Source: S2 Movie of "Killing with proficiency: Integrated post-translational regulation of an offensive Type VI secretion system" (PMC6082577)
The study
The authors use gene deletions and single-cell fluorescence microscopy in the bacterium Serratia marcescens Db10 to test how regulatory proteins control the Type VI secretion system (T6SS), a contractile machine that fires toxins into other cells.

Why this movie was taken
It shows the ΔpppA mutant, which lacks PppA, the phosphatase that removes phosphate from the T6SS protein Fha; S1 Movie is the wild-type counterpart. TssB-GFP (green) labels a sheath protein; bright foci mark assembled sheaths, extended or contracted. Green is overlaid on the DIC image (grey) of cells on a minimal glucose agarose pad at 30°C. The four panels are four separate example fields of the same strain. Images were taken every 90 s for 30 min (21 frames). No clock or scale bar is printed. Stage drift was corrected for related projection images; it is unclear whether it was corrected here, so whole-field shifts may be drift.

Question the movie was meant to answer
Where in the cells are TssB-GFP foci found over time, and how do their positions and presence behave from frame to frame without PppA?

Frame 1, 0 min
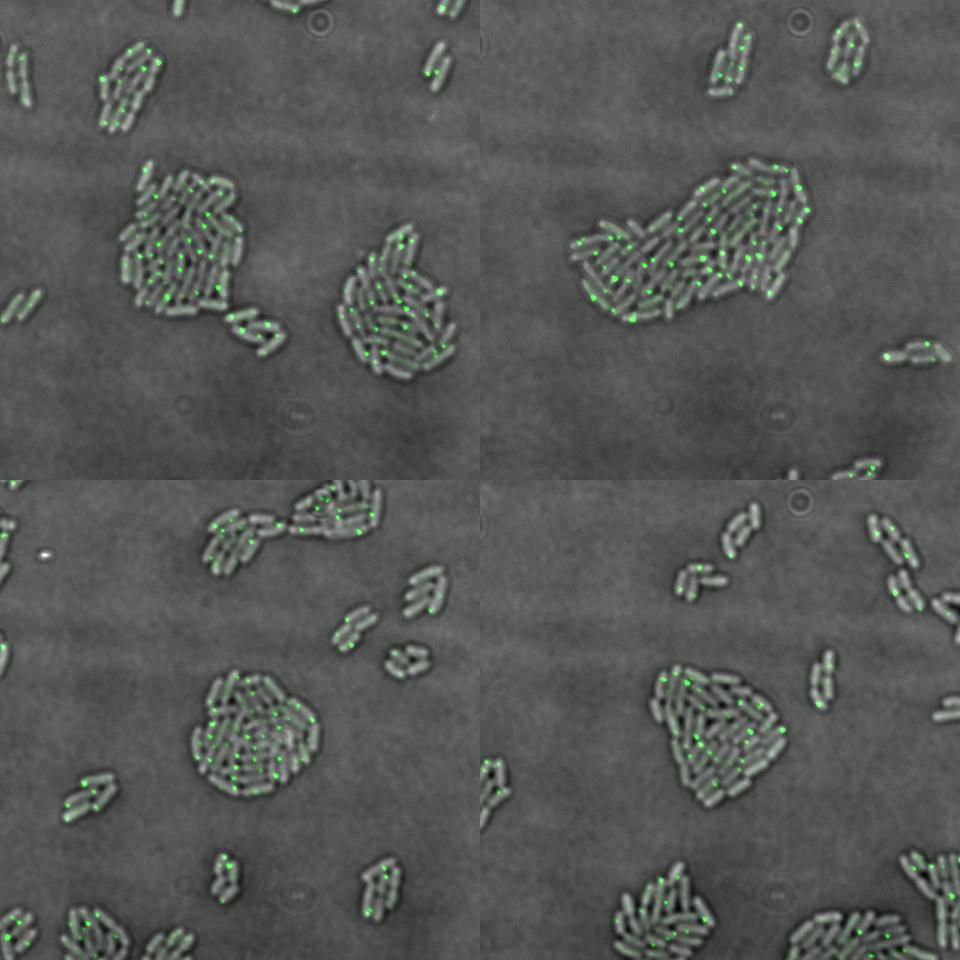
These are *Serratia marcescens* cells growing as flat clonal microcolonies, and they are armed with a Type VI secretion system. From work on this and related systems, a trans-envelope complex and baseplate anchor an Hcp tube inside a TssB-TssC sheath. Sheath contraction drives the tube and its toxin-loaded spike outward, and the ClpV ATPase then dismantles the spent sheath so its subunits can be reused. The kinase PpkA phosphorylates Fha to promote assembly, and PppA reverses this. With PppA missing, Fha phosphorylation should persist, so the test is whether machines still come and go, and whether they relocate between firings or keep reusing one site.

At the start, the mutant clearly assembles sheaths: many cells in all four fields carry one or sometimes more compact TssB-GFP foci, while others have none. Weak fluorescence along the cell bodies probably includes unassembled TssB. Many foci lie at cell edges or near poles, as expected for envelope-anchored machines, and they occur both inside colonies and at their margins, as well as in small isolated groups. Assembly is therefore not restricted to crowded cells. Neighbouring sisters should be protected by immunity proteins. A single frame cannot tell extended from contracted sheaths in most foci, or show whether any site is persistent.

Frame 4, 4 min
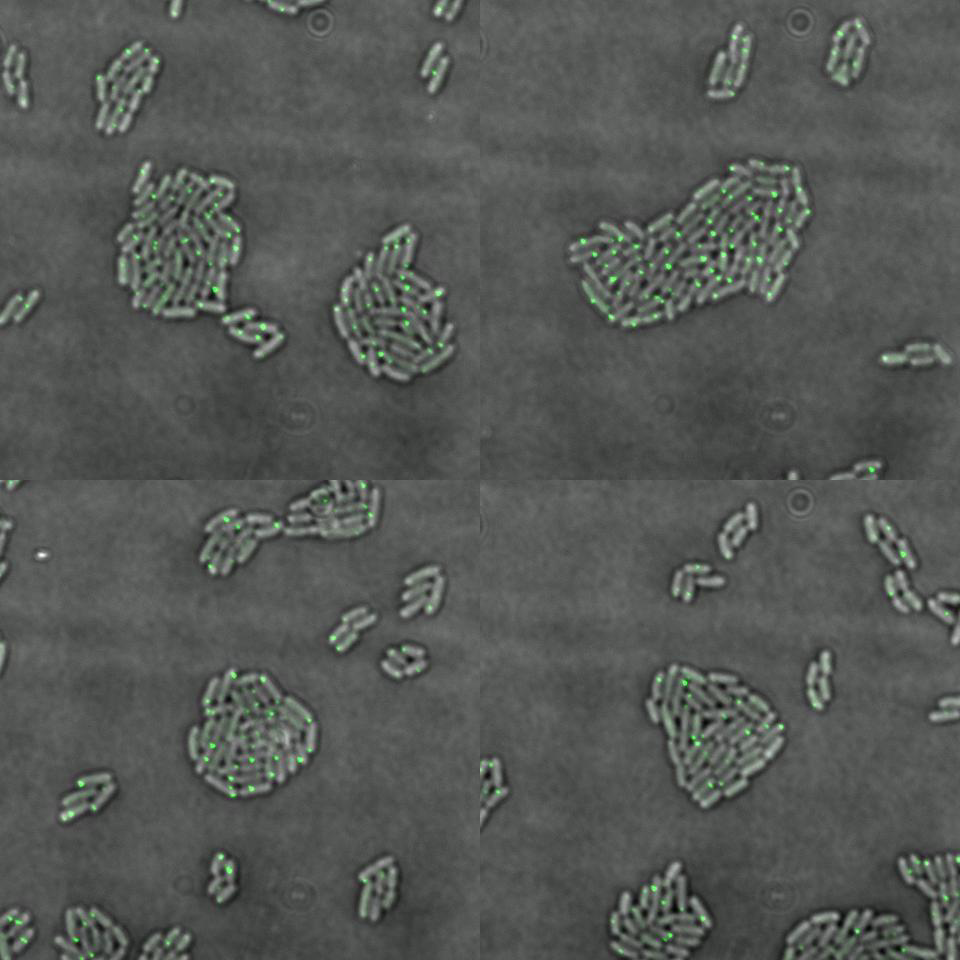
Without PppA, the cells still turn their sheaths over: within these few minutes TssB-GFP foci disappear in some cells and appear in others, so lasting Fha phosphorylation does not lock every machine in place. In the small chain beside the elongated colony, one sister loses a bright focus altogether by 4 min, and the focus at the chain's outer pole dims to about half, while neighbouring groups in that field keep bright foci, so loss of focus alone is an unlikely cause.

Other sites are much more stable. A focus at the cell tip linking two groups, and one at the outer pole of a nearby small cluster, recur in every frame, and nearly half of the starting foci still have a counterpart at the same spot. On one flank of the elongated colony, a bright focus fades at 2 and 3 min and then returns at almost the same spot, which would fit renewed assembly on a retained base complex. Published work found Serratia TssB foci immobile over seconds but changing over minutes (PMC4594159). At 90 s sampling, a lasting focus could be one long-lived sheath or repeated firing between images, so reuse remains a guess. The cells grow too little here to reshape the colonies.

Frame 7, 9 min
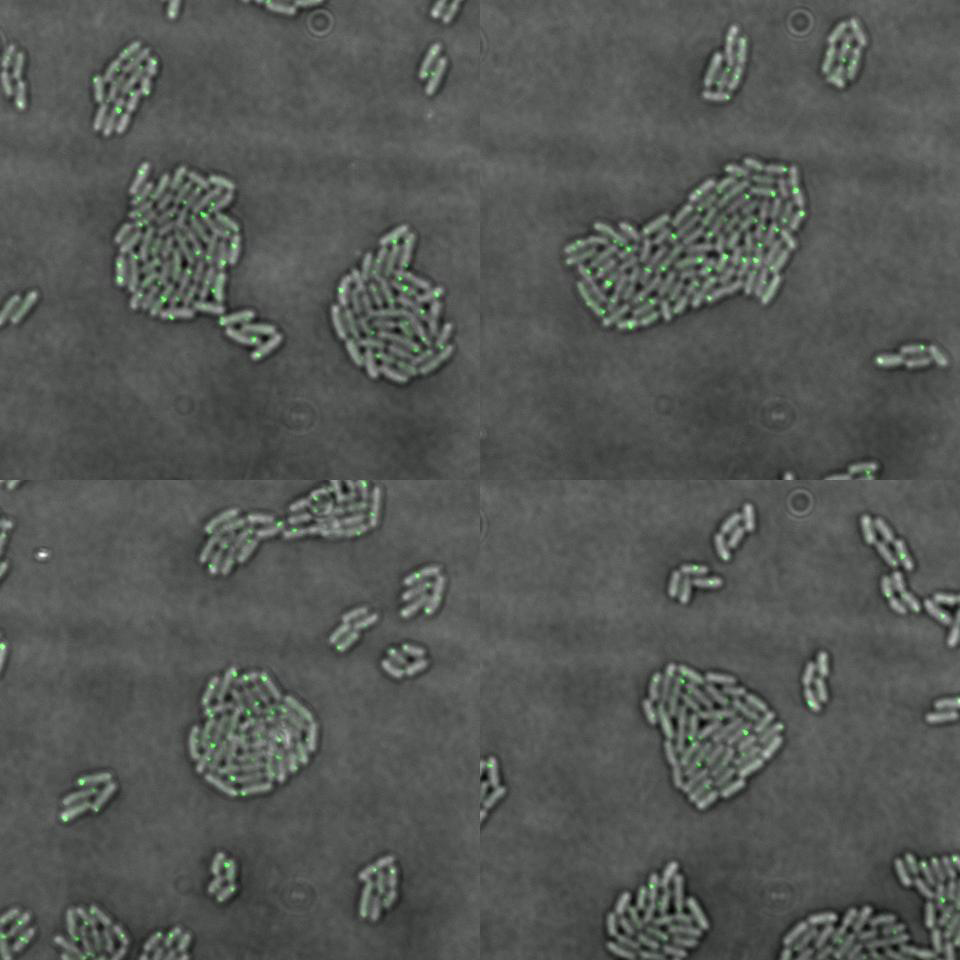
Without PppA, the cells keep cycling their sheaths, and several rebuild one where an earlier focus had faded. In the small chain beside the elongated colony, the outer pole I described as dimming is empty at 6 min, then carries a bright TssB-GFP focus again by 8 min. The sister in the same chain that had lost its focus regains one at the same spot at 6 min and still has it at 9 min. The tip linking two groups does the same: its focus is gone at 6 and 8 min, when the cell briefly shows one farther along its body, and a bright focus is back at the tip at 9 min. The simplest guess is that a base complex stays in the envelope and nucleates another sheath, though a new complex nearby could look the same.

Some sites do not visibly pause: the cell at the lower corner of the elongated colony shows a focus throughout. Yet sites without a recent focus also light up, since one arm of the V-shaped group near the triangular colony has no clear focus until 8 min. The mutant therefore retains both assembly at other places and long-lived or reused positions.

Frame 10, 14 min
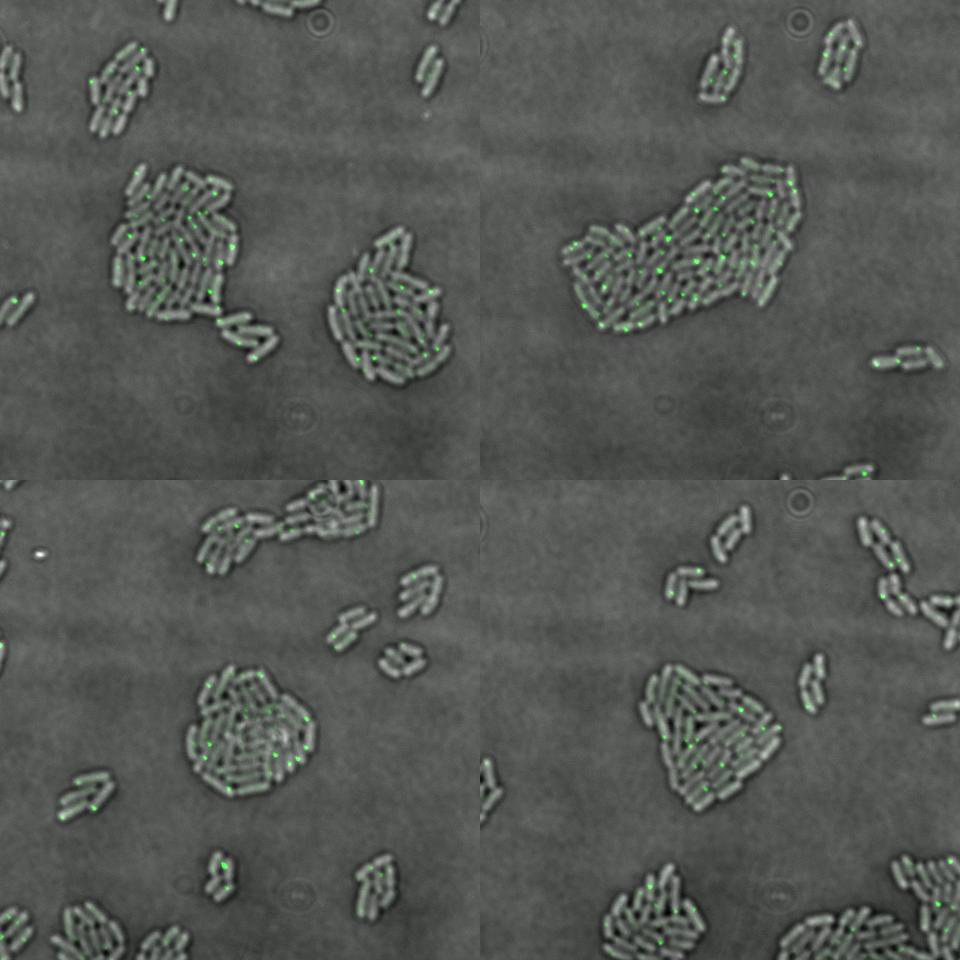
The ΔpppA cells keep dismantling and rebuilding sheaths, and a cell that moves assembly elsewhere may come back. In the small group trailing from the large colony, the outermost cell has a TssB-GFP focus near its outer pole at 9 min, one near its opposite pole at 10 min, and one at the outer pole again from 12 min. Two envelope sites probably serve that cell, with the first kept usable while the other is active.

The cell tip linking two groups, bright again at 9 min, holds only weak signal at 10 to 12 min and no bright focus at 14 min, so that position is durable but used intermittently. In the small V-shaped group, two arms lose or dim their foci by 10 min while a sister still has a weak one. One of those arms has a focus again at 14 min, but closer to its outer end, which fits a new assembly site better than reuse of the same base, although a sheath could also have slid or tilted.

Elsewhere, the chain beside the elongated colony holds its outer-pole focus throughout, as does the cell at that colony's lower corner. Sisters micrometres apart thus behave independently, which argues for cell-by-cell control of assembly. Slight dimming from bleaching or focus could hide weak sheaths, but not explain new ones.

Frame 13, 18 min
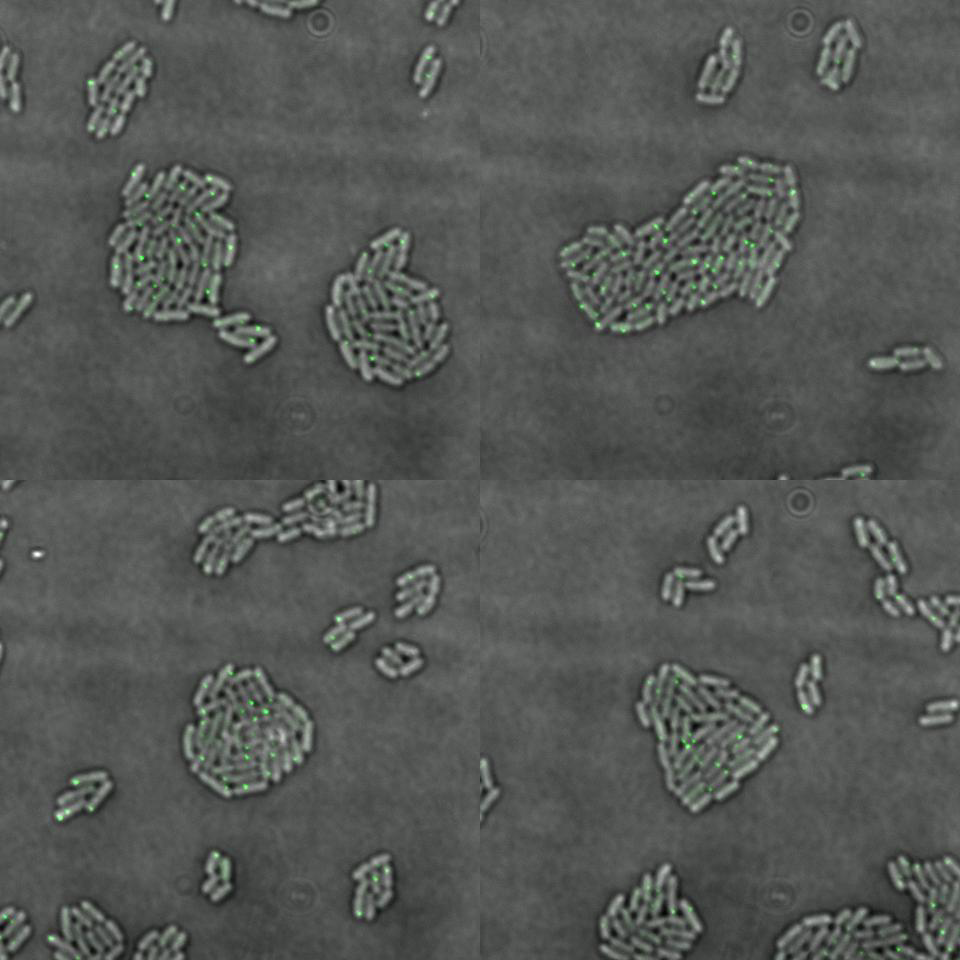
Without PppA, cells still return spent sheath protein to a soluble pool. In the pair of short cells below the round colony, one cell loses its bright TssB-GFP focus between 14 and 16 min: the focus has dimmed to about half by 15 min, and the cell body, dark while the sheath was assembled, becomes evenly bright as it does so. No comparable focus has re-formed there by 18 min. That fits disassembly, probably by ClpV (TssH in Serratia), with the freed subunits spreading through the cytoplasm; a sheath moving out of focus is less likely, since it would not brighten the body. Its neighbour then shows a focus at its own tip by 18 min.

The round colony redistributes its foci too: several along one flank fade while brighter ones arise toward the interior. In the arrow-shaped group beside it, one arm's weak focus brightens by 16 min and stays bright. The lower-corner cell of the elongated colony still carries its focus, whereas the outer pole of the nearby chain is empty at 16 and 18 min, so even in one field durable sites persist alongside this turnover.

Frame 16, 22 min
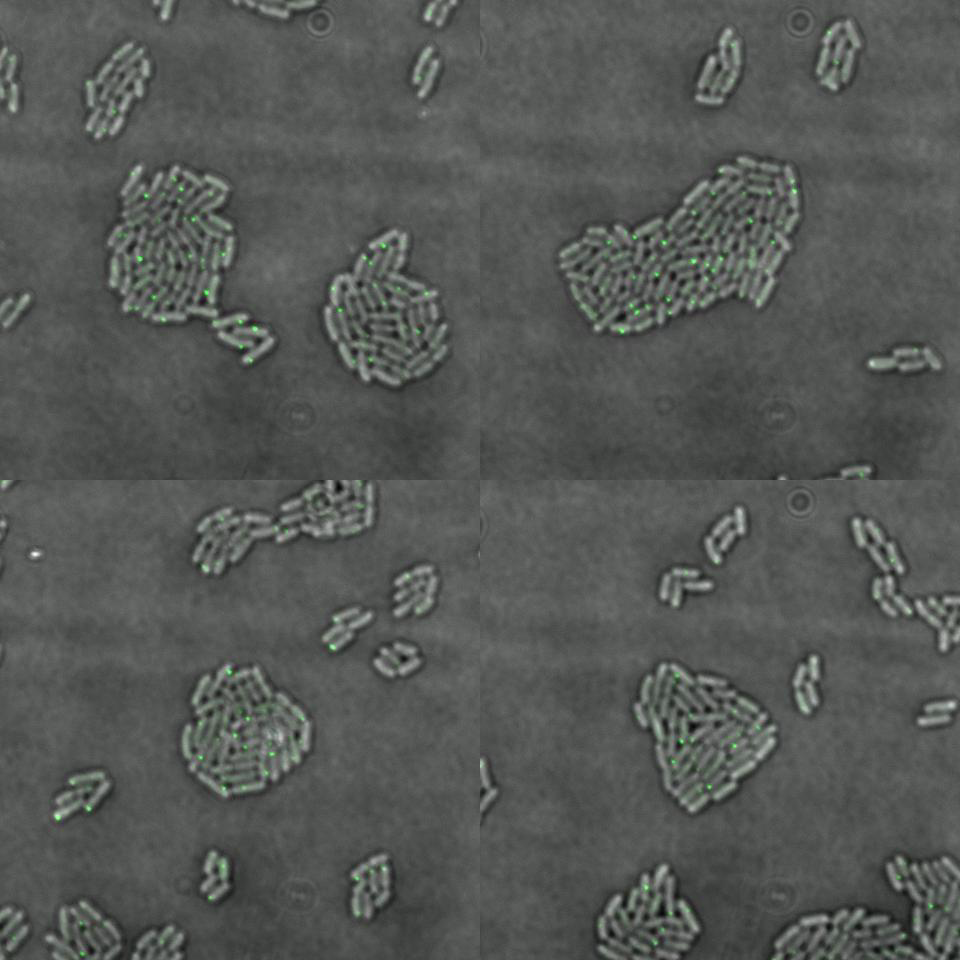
Without PppA, cells pause and then restart assembly at places they have used before. The outer pole of the chain beside the elongated colony, empty at 18 min, carries a bright TssB-GFP focus at 20 min and has lost it again at 21 and 22 min. In the small group trailing from the large colony, the outermost cell rebuilds a clear focus at its outer pole from 20 to 22 min, where only a weak one remained at 18 min, while the curved cell next to it loses the focus at its inner pole. Both changes fit sheath turnover on envelope complexes that stay in place. A third sister keeps its focus at nearly the same spot.

The arrow-shaped group retains two of its three foci, while the third, on the upper arm, has dimmed by 22 min. At the junction linking two groups, the adjoining cell shows a focus at 21 min and weak signal lies on both sides at 22 min, so reuse of the original tip is uncertain. The lower-corner cell of the elongated colony stays bright, yet a site just beside it goes off at 20 min, on at 21 min and off at 22 min. Neighbouring machines thus keep separate rhythms, which a change in focus would not produce.

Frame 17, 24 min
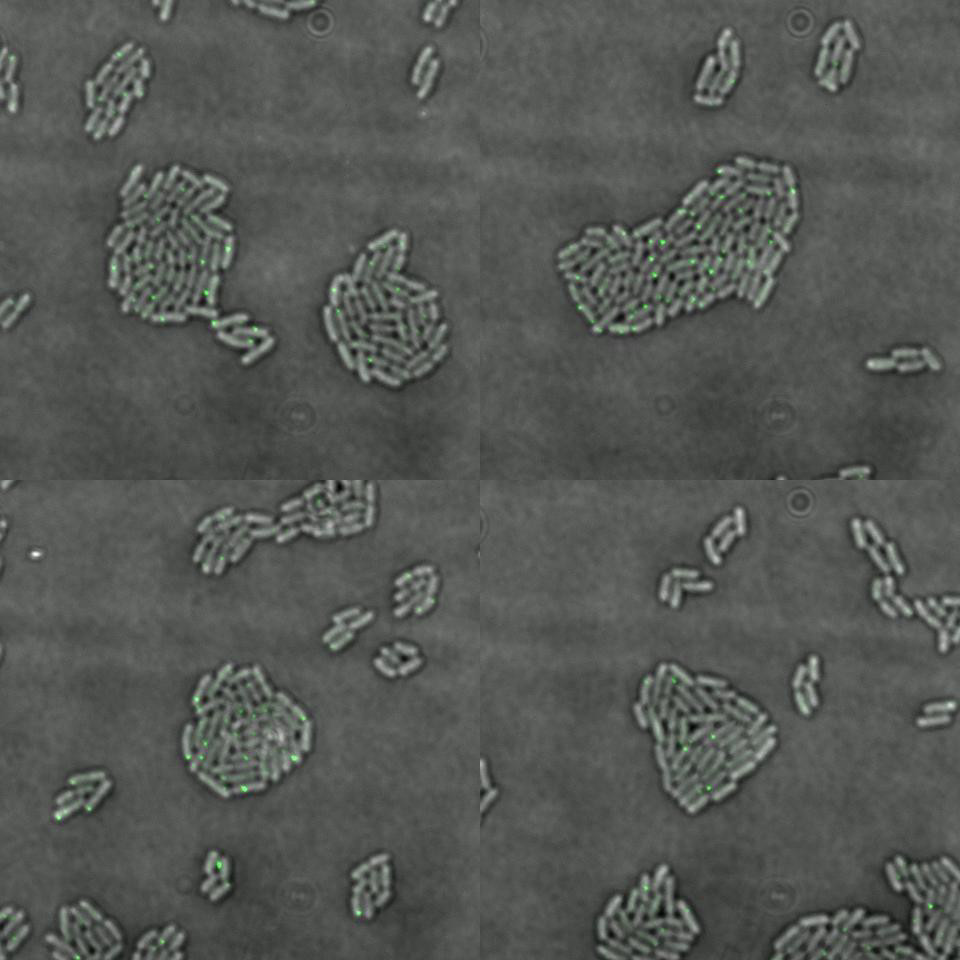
Without PppA, cells switch some sheath sites off and others on within 90 s, and neighbouring sisters still differ. In the small group trailing from the large colony, the outermost cell loses the TssB-GFP focus at its outer pole. A second cell loses a mid-body focus while a faint spot at its colony-facing pole becomes bright. The curved cell's focus is now at its inner pole instead of along its body, the same pole it had used at 18 min. The adjoining sister's focus stays put, though weaker. Disassembly followed by assembly on another envelope complex is the simplest explanation, and the curved cell suggests that such a complex can be one used before, although a moving sheath could account for it.

The large colony loses several bright foci, yet one near its lower corner holds and weak ones at fixed spots brighten, probably by sheath growth or renewed assembly. The round colony gains edge foci as interior ones fade, some of them at edge spots occupied earlier, so the earlier inward shift was not a lasting trend. The tip linking two groups is empty again, so use of that region is intermittent. Losses and gains within the same fields argue against focus drift alone.

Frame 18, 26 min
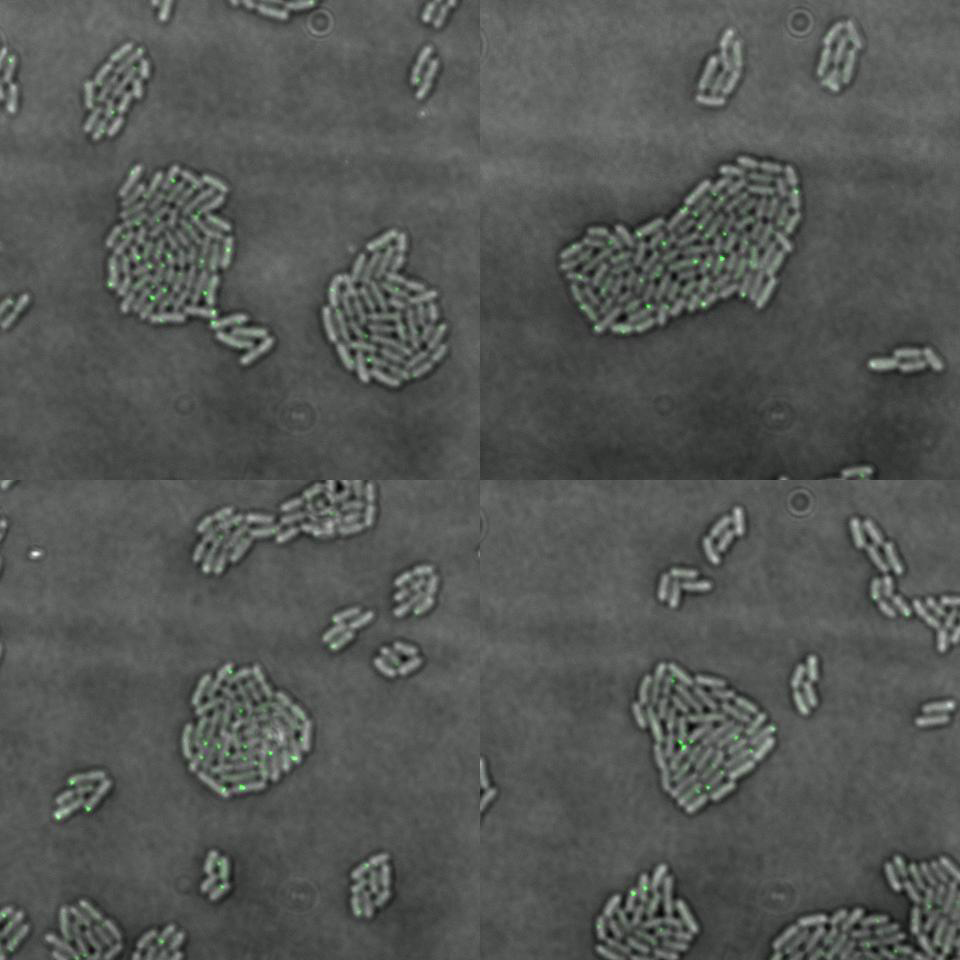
Without PppA, cells in the same colony keep some sheath positions, vacate others and return to some used earlier. In the elongated colony, the TssB-GFP foci on its far flank and near its lower corner stay put, and two interior sites brighten, one of them strongly. Interior neighbours that were bright at 24 min dim or disappear, as does a focus on the upper edge. A cell in the notch of the lower edge gains a focus that was absent from 21 to 24 min, but the same spot had carried one repeatedly up to 16 min. Renewed assembly on a retained envelope complex, with disassembly of other sheaths, probably by ClpV, best explains this mixture.

The group trailing from the large colony loses two foci, including the adjoining sister's long-held one, while its colony-facing pole holds and a bright focus arises in the colony cell it touches. In the triangular colony, a cluster of bright foci beside the central gap lights up again where foci had been seen since the start, and others appear on one flank. The arrow-shaped group shows all three of its foci, the upper arm having regained its own. Even now, late in the movie, assembly has not run down completely, and contraction itself remains unresolved at this sampling.

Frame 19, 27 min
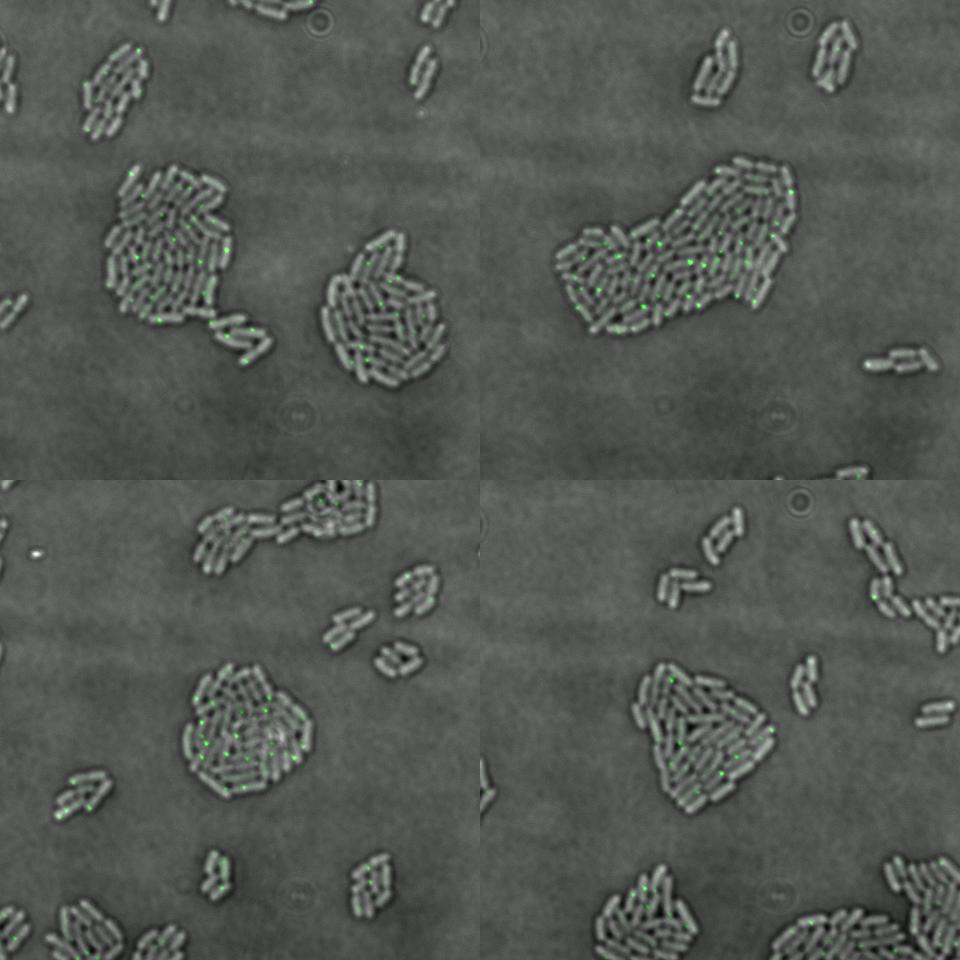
Without PppA, many sheaths change within this single 90 s step, with only about two-fifths of the foci still at the same spot, so a good share of them turn over on about that timescale while others outlast it. In the elongated colony, the brightest interior TssB-GFP focus dims to about half, while a weak focus in its near neighbourhood brightens at an unchanged spot, probably as a sheath grows. The notch cell keeps the focus it regained at 26 min, and a cell beside it now has one at its outer tip. The far-flank and lower-edge foci stay put.

Elsewhere, losses and gains nearly balance. The adjacent bright foci beside the triangular colony's gap dwindle, and the focus where the trailing group meets the large colony disappears, both consistent with disassembly. Yet in that trailing group the outermost cell has a focus at its outer pole again, the pole it had emptied by 24 min, and the curved cell gains one farther along its body. A protruding cell of the large colony brightens a weak focus in place. Such opposite changes within one field argue against focus or bleaching alone, though contraction is still not resolved.

